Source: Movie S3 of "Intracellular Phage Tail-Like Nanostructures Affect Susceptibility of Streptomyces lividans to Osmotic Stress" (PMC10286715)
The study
S. lividans, a filamentous soil bacterium, makes phage tail-like nanostructures called SLPs. The authors examine where these particles are found, which proteins they associate with, and how strains lacking them grow under different conditions. Streptomyces colonies grow first as substrate mycelium and can then raise aerial mycelium, which turns into spore chains.

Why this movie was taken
It follows colonies of the ΔslpS mutant, which lacks the SLP sheath protein, on solid mannitol soy flour (MS) medium with 10% (wt/vol) sucrose to raise osmolarity. A companion movie films the parental strain TK23 on the same medium. Plates were precultured for 2 days before filming, with about 100 spores per plate, and kept at about 30°C. Single panel, low-magnification colour view of several separate colonies; no fluorescent marker or stain is mentioned. 46 frames; the printed clock (dd:hh:mm:ss) runs from 0 to 45 h, so about 1 h per frame, counted from the start of filming. Scale bar 2,000 µm. The genotype is from the caption, not printed in the frames.

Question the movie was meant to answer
How do the size and surface appearance of ΔslpS colonies change over time on high-osmolarity medium?

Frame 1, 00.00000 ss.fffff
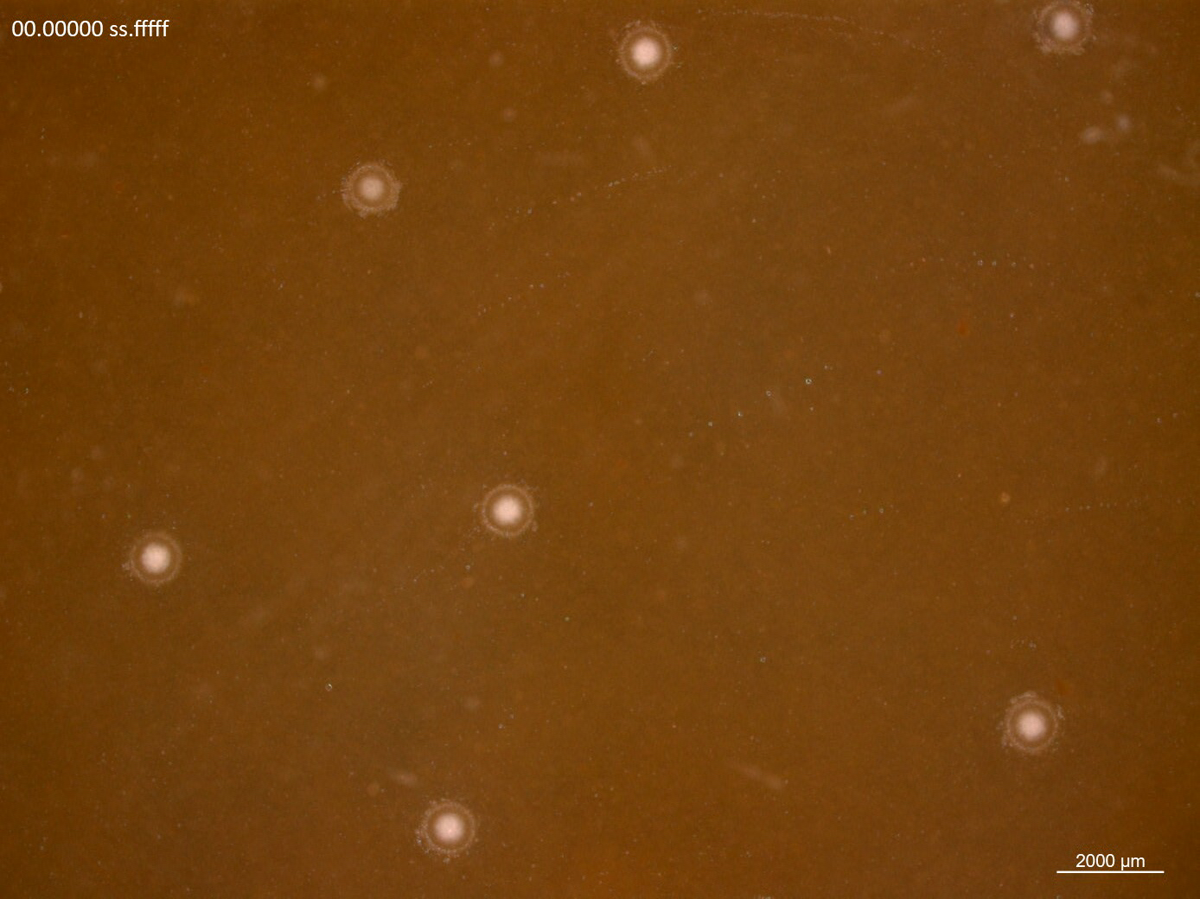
Each colony here is a Streptomyces lividans mycelium grown from roughly one spore. Its hyphae extend at their tips and branch, first spreading over and into the agar as substrate mycelium; in this genus, hyphae coated in hydrophobic proteins later break into the air and septate into spore chains. TK23 also makes SLPs, contractile phage tail-like particles with a sheath around an inner tube, which stay in the cytoplasm. ΔslpS lacks the sheath protein, which is needed to build them (PMC13277306), so it should not form functional particles. Sucrose at 10% lowers water availability and, with it, probably the turgor that drives tip growth, so the movie tests whether colonies without intact SLPs still expand and differentiate under that load; judging the mutation's effect needs the TK23 companion movie.

After 2 days of preculture, seven well-separated colonies are already established and close in size, which suggests near-synchronous germination; an eighth shows only its first specks at the field margin. Each has a dense pale centre about 0.5 mm across, a thinner surrounding zone bounded by a ring at about 1 mm, and a ragged fringe, reaching about 1.3 mm, where young hyphae are probably advancing. The centre is the oldest, thickest mycelium and scatters the most light; it may already carry early aerial hyphae, but this magnification cannot separate those from dense substrate growth. The gaps between colonies leave room for radial growth before neighbours compete.

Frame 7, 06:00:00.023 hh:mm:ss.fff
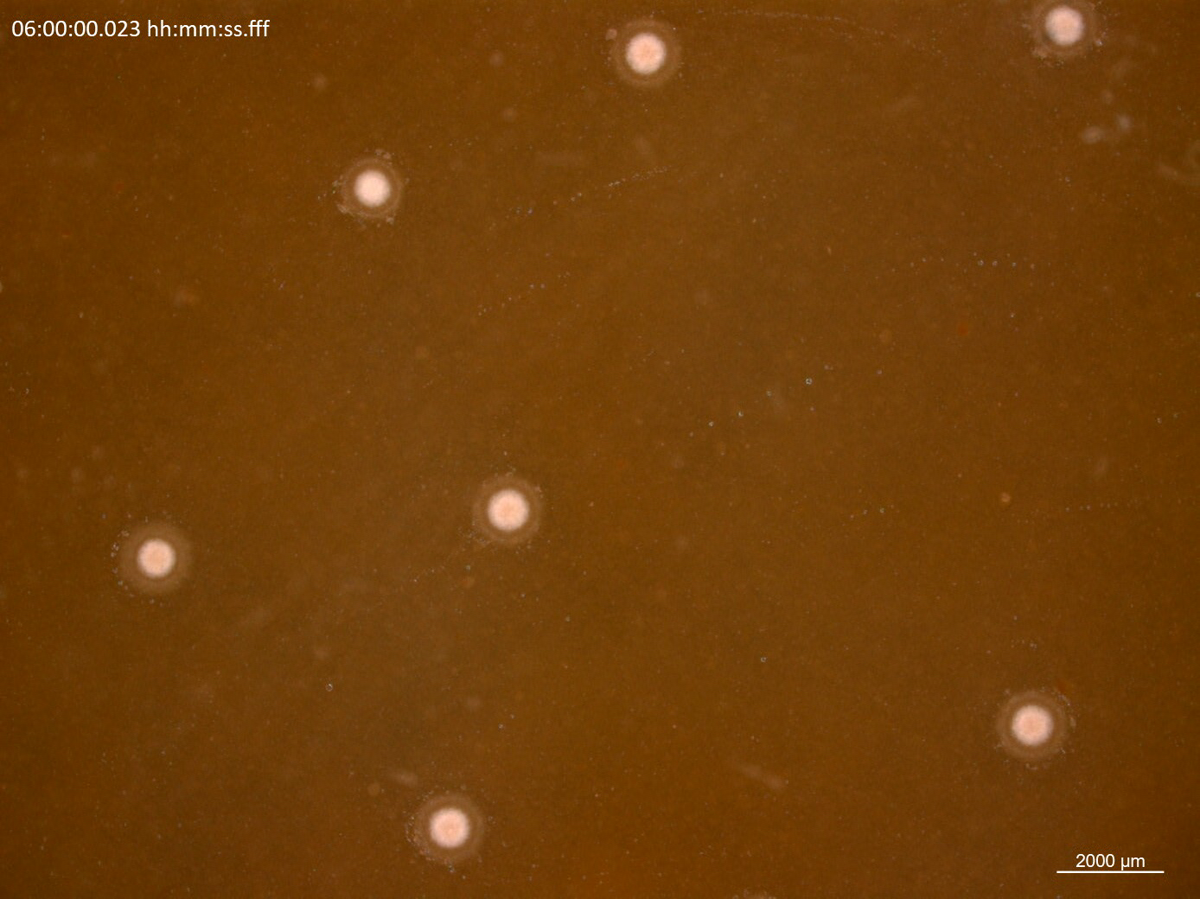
The ΔslpS colonies are growing outward and thickening at once, so without the sheath protein they still grow on 10% sucrose. The broken fringe moves outward with each colony, from about 1.3 to 1.6 mm across, an edge advance of roughly 30 µm per hour that fits hyphal tip extension; it is therefore probably the sparse leading growth. The smoother thin zone inside it follows from about 1 to 1.3 mm.

The dense centre spreads from about 0.5 to 0.75 mm and becomes sharper-edged, so older mycelium is filling in behind the front, probably by branching and perhaps by raising air-filled aerial hyphae that scatter more light; texture is not resolved well enough to choose. Most centres brighten only for the first 2–4 h. By 6 h the middle of several is slightly duller than its rim, possibly an early age-related change in the oldest hyphae, while the smallest colony is still brightening, so it seems to run a few hours behind.

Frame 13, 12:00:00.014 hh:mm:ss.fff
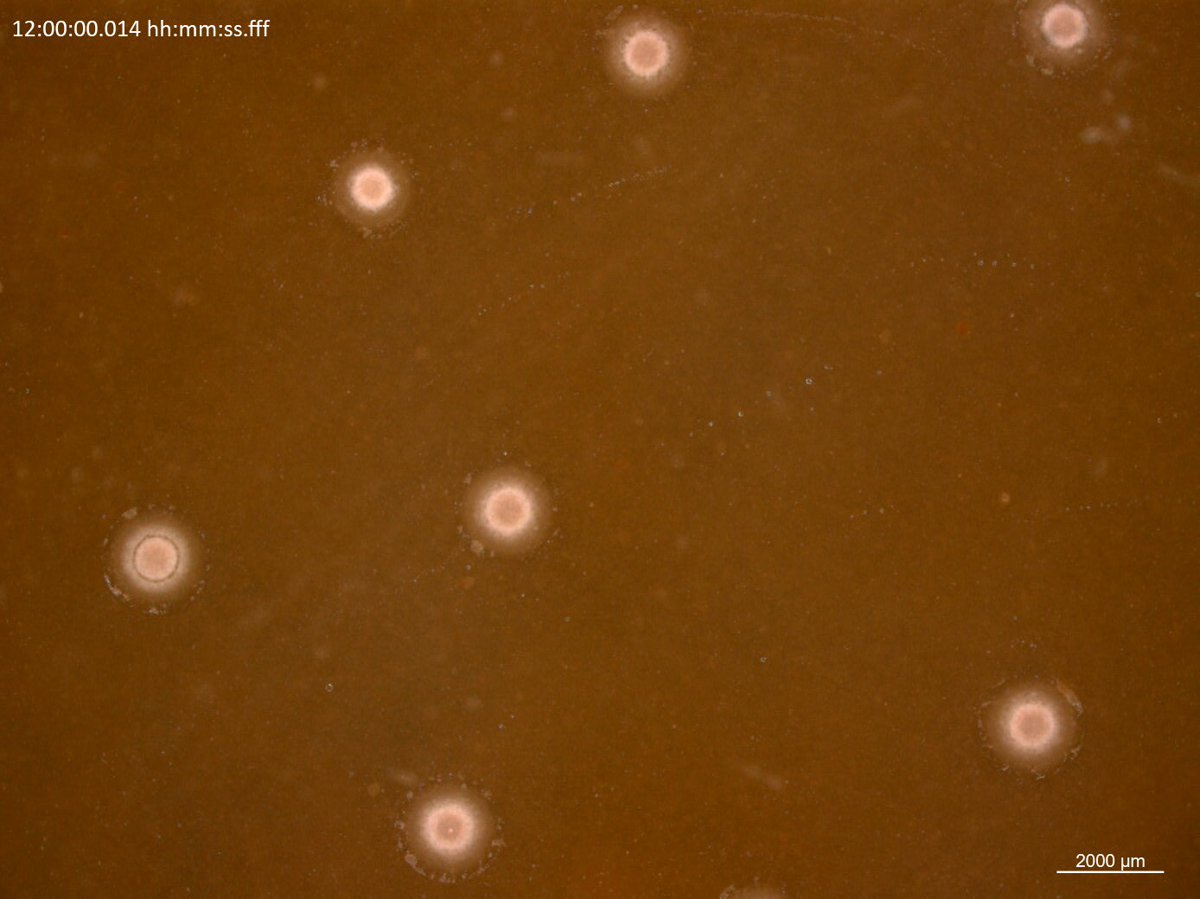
The ΔslpS colonies keep spreading while their surface ages from the centre outward. The oldest mycelium loses its even whiteness, and the tone shift suspected at 5–6 h becomes a clear darker, pinkish-tan disc inside a bright rim in most colonies. The formerly translucent zone around it whitens, most strongly from about 10 h, probably as hyphae there thicken and begin to rise into the air. The darker core could be aerial hyphae starting to mature toward spores, or a pigment or wetness change in old mycelium; spore chains are not resolvable here.

The sparse speckled front advances from about 1.6 to 2.0 mm across, still near 30 µm per hour at the edge, so maturing of the centre does not come at the cost of radial growth. The dense white zone widens from about 0.75 to 1.1 mm. Development is not fully synchronous: the smallest colony darkens late and its outer zone stays thin. In one colony a narrow dark ring about 0.85 mm across appears around the core by 8–9 h and persists, possibly a band of sparse aerial cover between older and newer growth.

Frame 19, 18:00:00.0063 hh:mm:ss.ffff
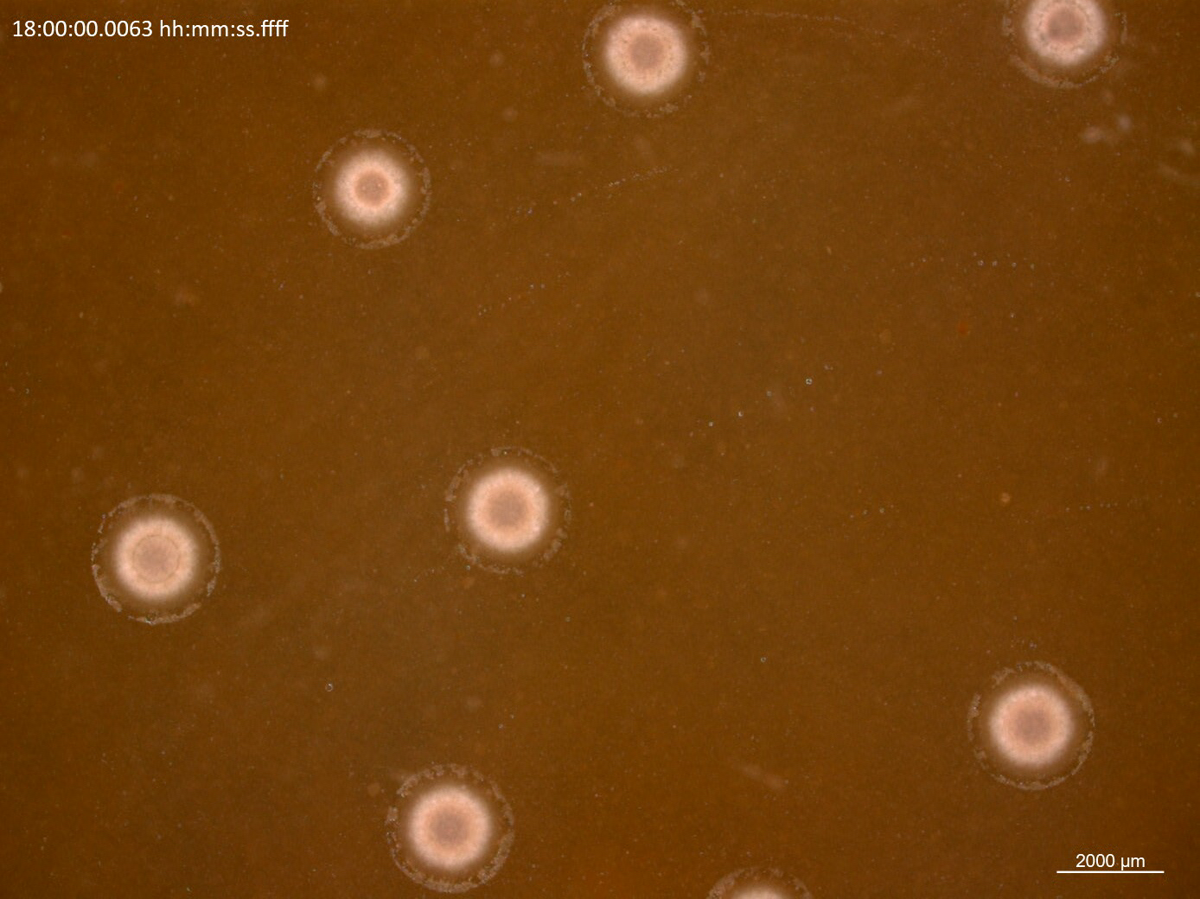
The ΔslpS colonies are whitening outward faster than they spread, so without the sheath protein the mycelium keeps filling in on 10% sucrose. The dense white zone widens from about 1.1 to 1.6 mm across in most colonies, roughly 40 µm per hour at the edge. The whitened zone is probably young aerial hyphae rising over established substrate mycelium, while the tan core deepens and blends into its rim as the oldest growth ages. The smallest colony lags but follows the same sequence, gaining its broad white zone and darker core mainly from 12 to 18 h.

In the colony with the dark ring, the ring stays in place and fades as growth passes it, consistent with a sparse band being covered over.

The specks at the front multiply and join into a nearly closed circle, which moves outward with each colony from about 2.0 to 2.4 mm, roughly 30 µm per hour. The leading growth is therefore becoming more continuous: perhaps sparse substrate hyphae thickening or lifting the agar surface, though the margin of a secreted fluid could look similar.

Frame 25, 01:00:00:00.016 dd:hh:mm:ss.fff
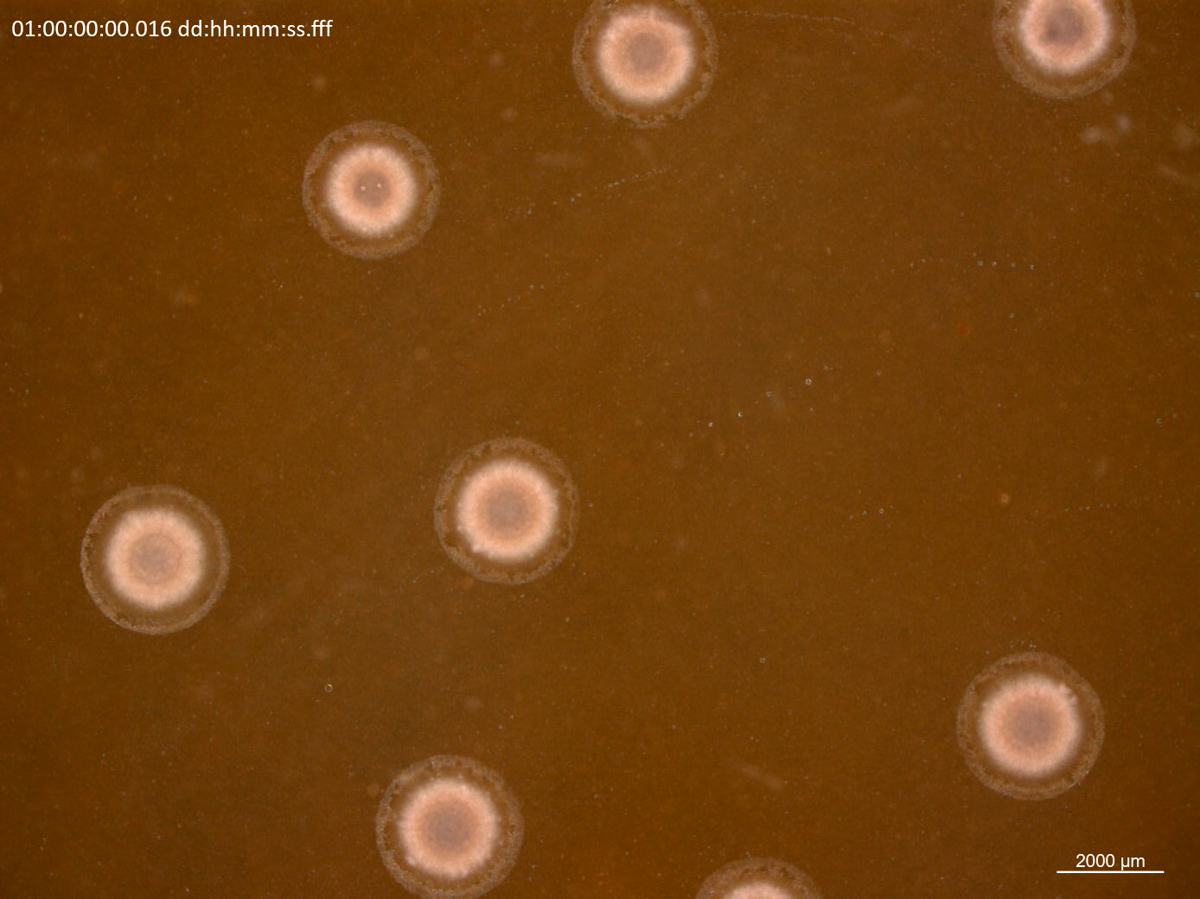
The ΔslpS colonies keep expanding at their margins while the mycelium behind matures, so their growth has not stalled after a day on sucrose. The speckled outer circle closes into a continuous textured band and advances from about 2.4 to 2.75 mm across, roughly 30 µm per hour at the edge. Its continuity and constant speed fit a thin leading substrate mycelium better than a fluid margin.

The white zone follows to about 1.9 mm, and its margin turns crisper and radially streaked, as expected if bundles of aerial hyphae rise over radially growing mycelium. A translucent belt still separates it from the front, so thickening lags behind spreading by many hours. The tan core broadens too.

In the smallest colony, two bright points that were faint at the centre by about 18 h become steadily brighter and widen. They stay a constant 0.3 mm apart, so they are more likely two separate small raised bodies, such as exuded droplets or tufts of hyphae, than two reflections from one swelling droplet.

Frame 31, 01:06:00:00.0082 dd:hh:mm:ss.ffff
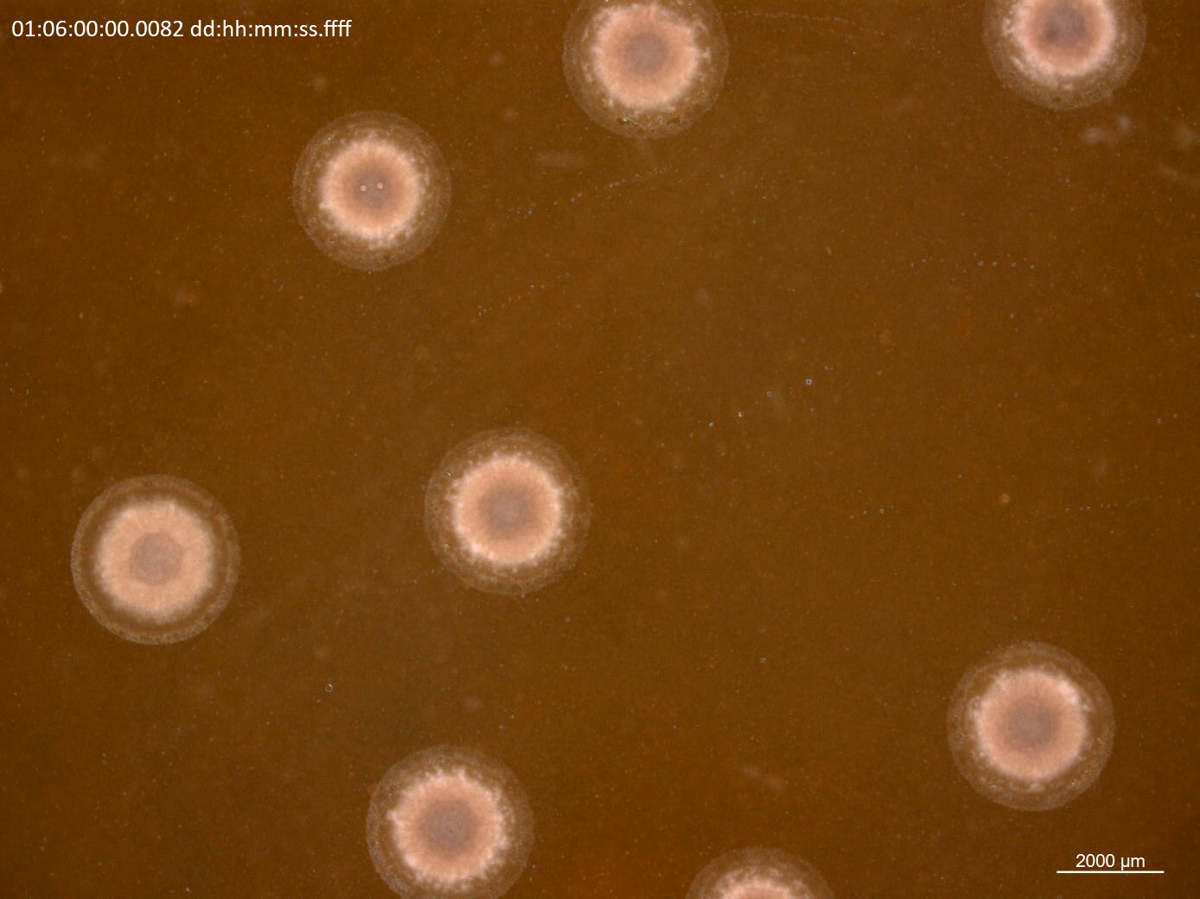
The ΔslpS colonies keep spreading, but their surface growth becomes patchy. The thin front advances from about 2.75 to 3.1 mm across, roughly 30 µm per hour at the edge, so substrate hyphae are still extending steadily on sucrose. The white zone behind it moves a little more slowly, to about 2.2 mm in most colonies, near 25 µm per hour. From about 25–27 h, separate pale tufts appear in the translucent belt ahead of it and multiply, leaving its margin ragged. Aerial growth is probably now starting at scattered sites in younger mycelium, perhaps where local density, nutrients or wetness allow it, though dense substrate clumps could look similar.

One colony behaves differently: its white zone widens more, to about 2.3 mm, with a smoother margin and a largely clear belt. With one genotype on one plate, this suggests local conditions or colony history matter.

Tan colour spreads outward, narrowing the bright rim, as ageing follows growth.

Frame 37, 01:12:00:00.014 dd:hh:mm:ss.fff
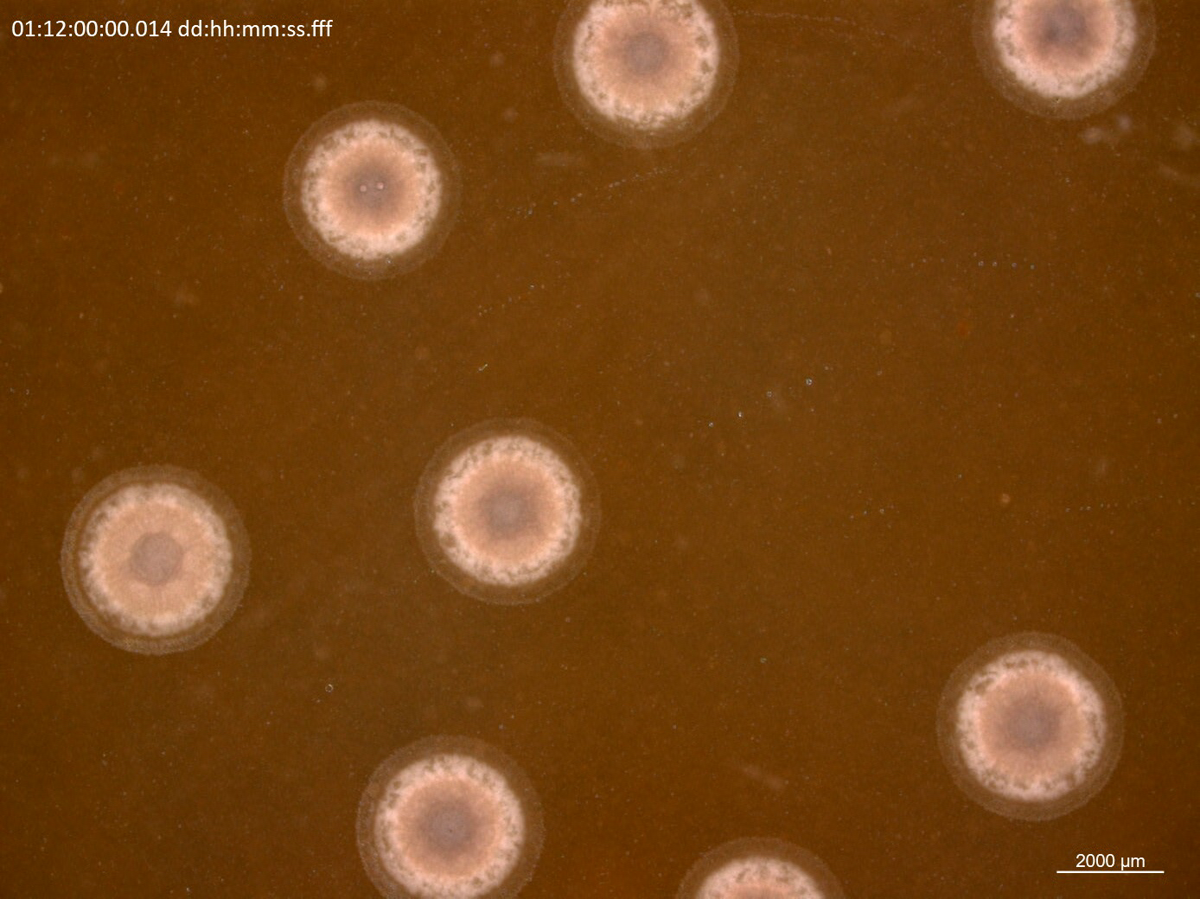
The ΔslpS colonies now whiten faster, as the scattered tufts multiply and merge into a new white ring. In most colonies the white zone widens from about 2.2 to 2.75 mm across, roughly 45–50 µm per hour at the edge. The thin front keeps its steady pace, from about 3.1 to 3.45 mm, so the belt between them narrows. The white edge now lies where the front was about 12 h ago, suggesting that mycelium of a certain age or density becomes able to thicken, probably by raising aerial hyphae. Filling is incomplete: small dark gaps remain between the merged tufts, probably sites with sparse aerial cover.

The exceptional smooth colony now forms a tufted, scalloped margin too, at about 2.85 mm, so its difference was partly one of timing. Its core stays more sharply bounded than the others.

Growth that was the bright rim at 30 h turns tan as the new ring forms outside it, so ageing still follows growth outward.

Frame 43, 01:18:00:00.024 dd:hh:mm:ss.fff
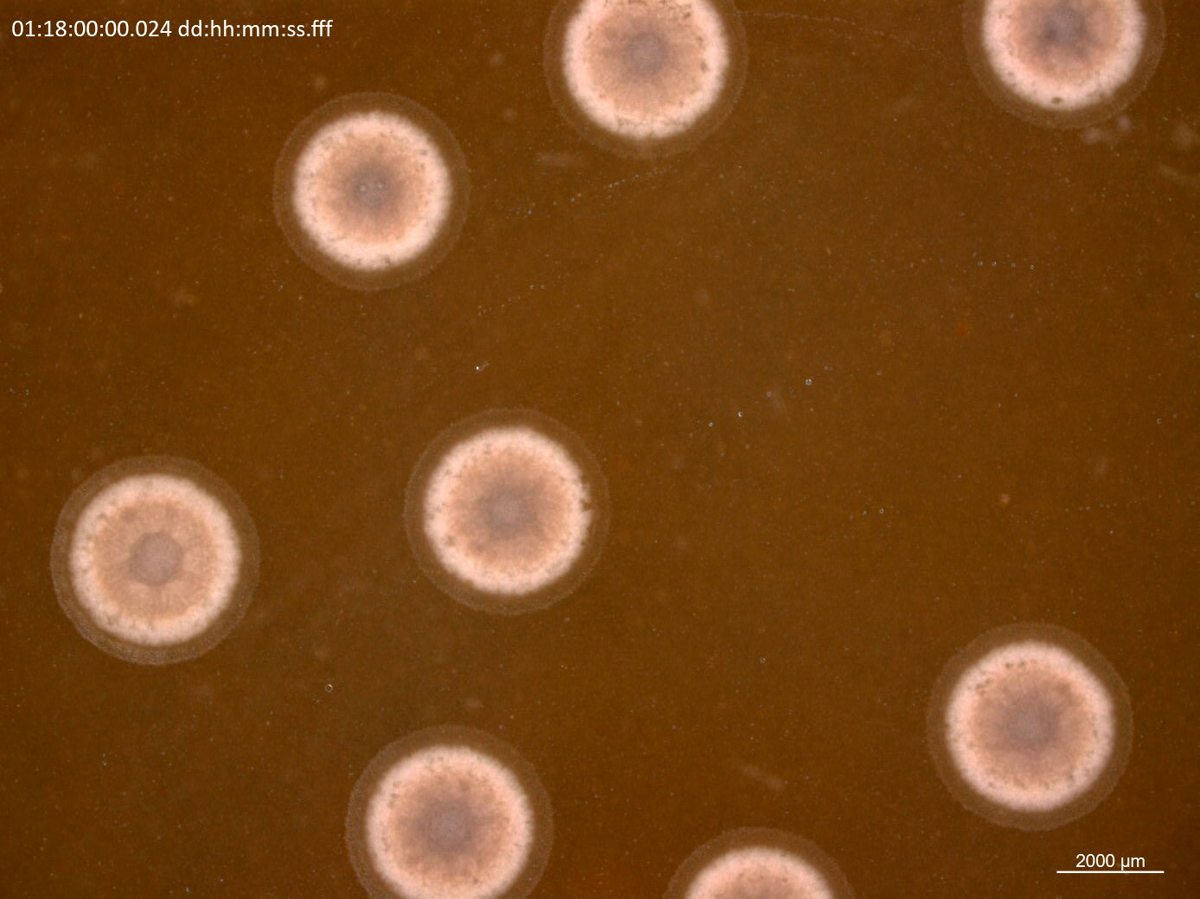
The ΔslpS colonies shift from patchy whitening back to a largely continuous advance, with surface growth keeping pace with the front. The white zone widens from about 2.75 to 3.1 mm across and the thin front from about 3.45 to 3.8 mm, both roughly 30 µm per hour at the edge, so the translucent belt keeps a nearly constant width. The white edge again lies where the front was about 12 h earlier, which strengthens the idea that mycelium whitens once it reaches a certain age or density.

The dark gaps between tufts shrink hour by hour and have mostly closed by 42 h, probably as neighbouring aerial hyphae lengthen and cover them; a few small pits remain. This suggests whitening there was delayed rather than blocked. An exception opens in the central colony from about 39 h, where one side of the white margin stays notched while lobes on either side grow past it.

In the smallest colony, the paired bright points fade late in the interval, consistent with shrinking droplets or a less reflective surface. Tan ageing continues outward, but spores still cannot be identified.

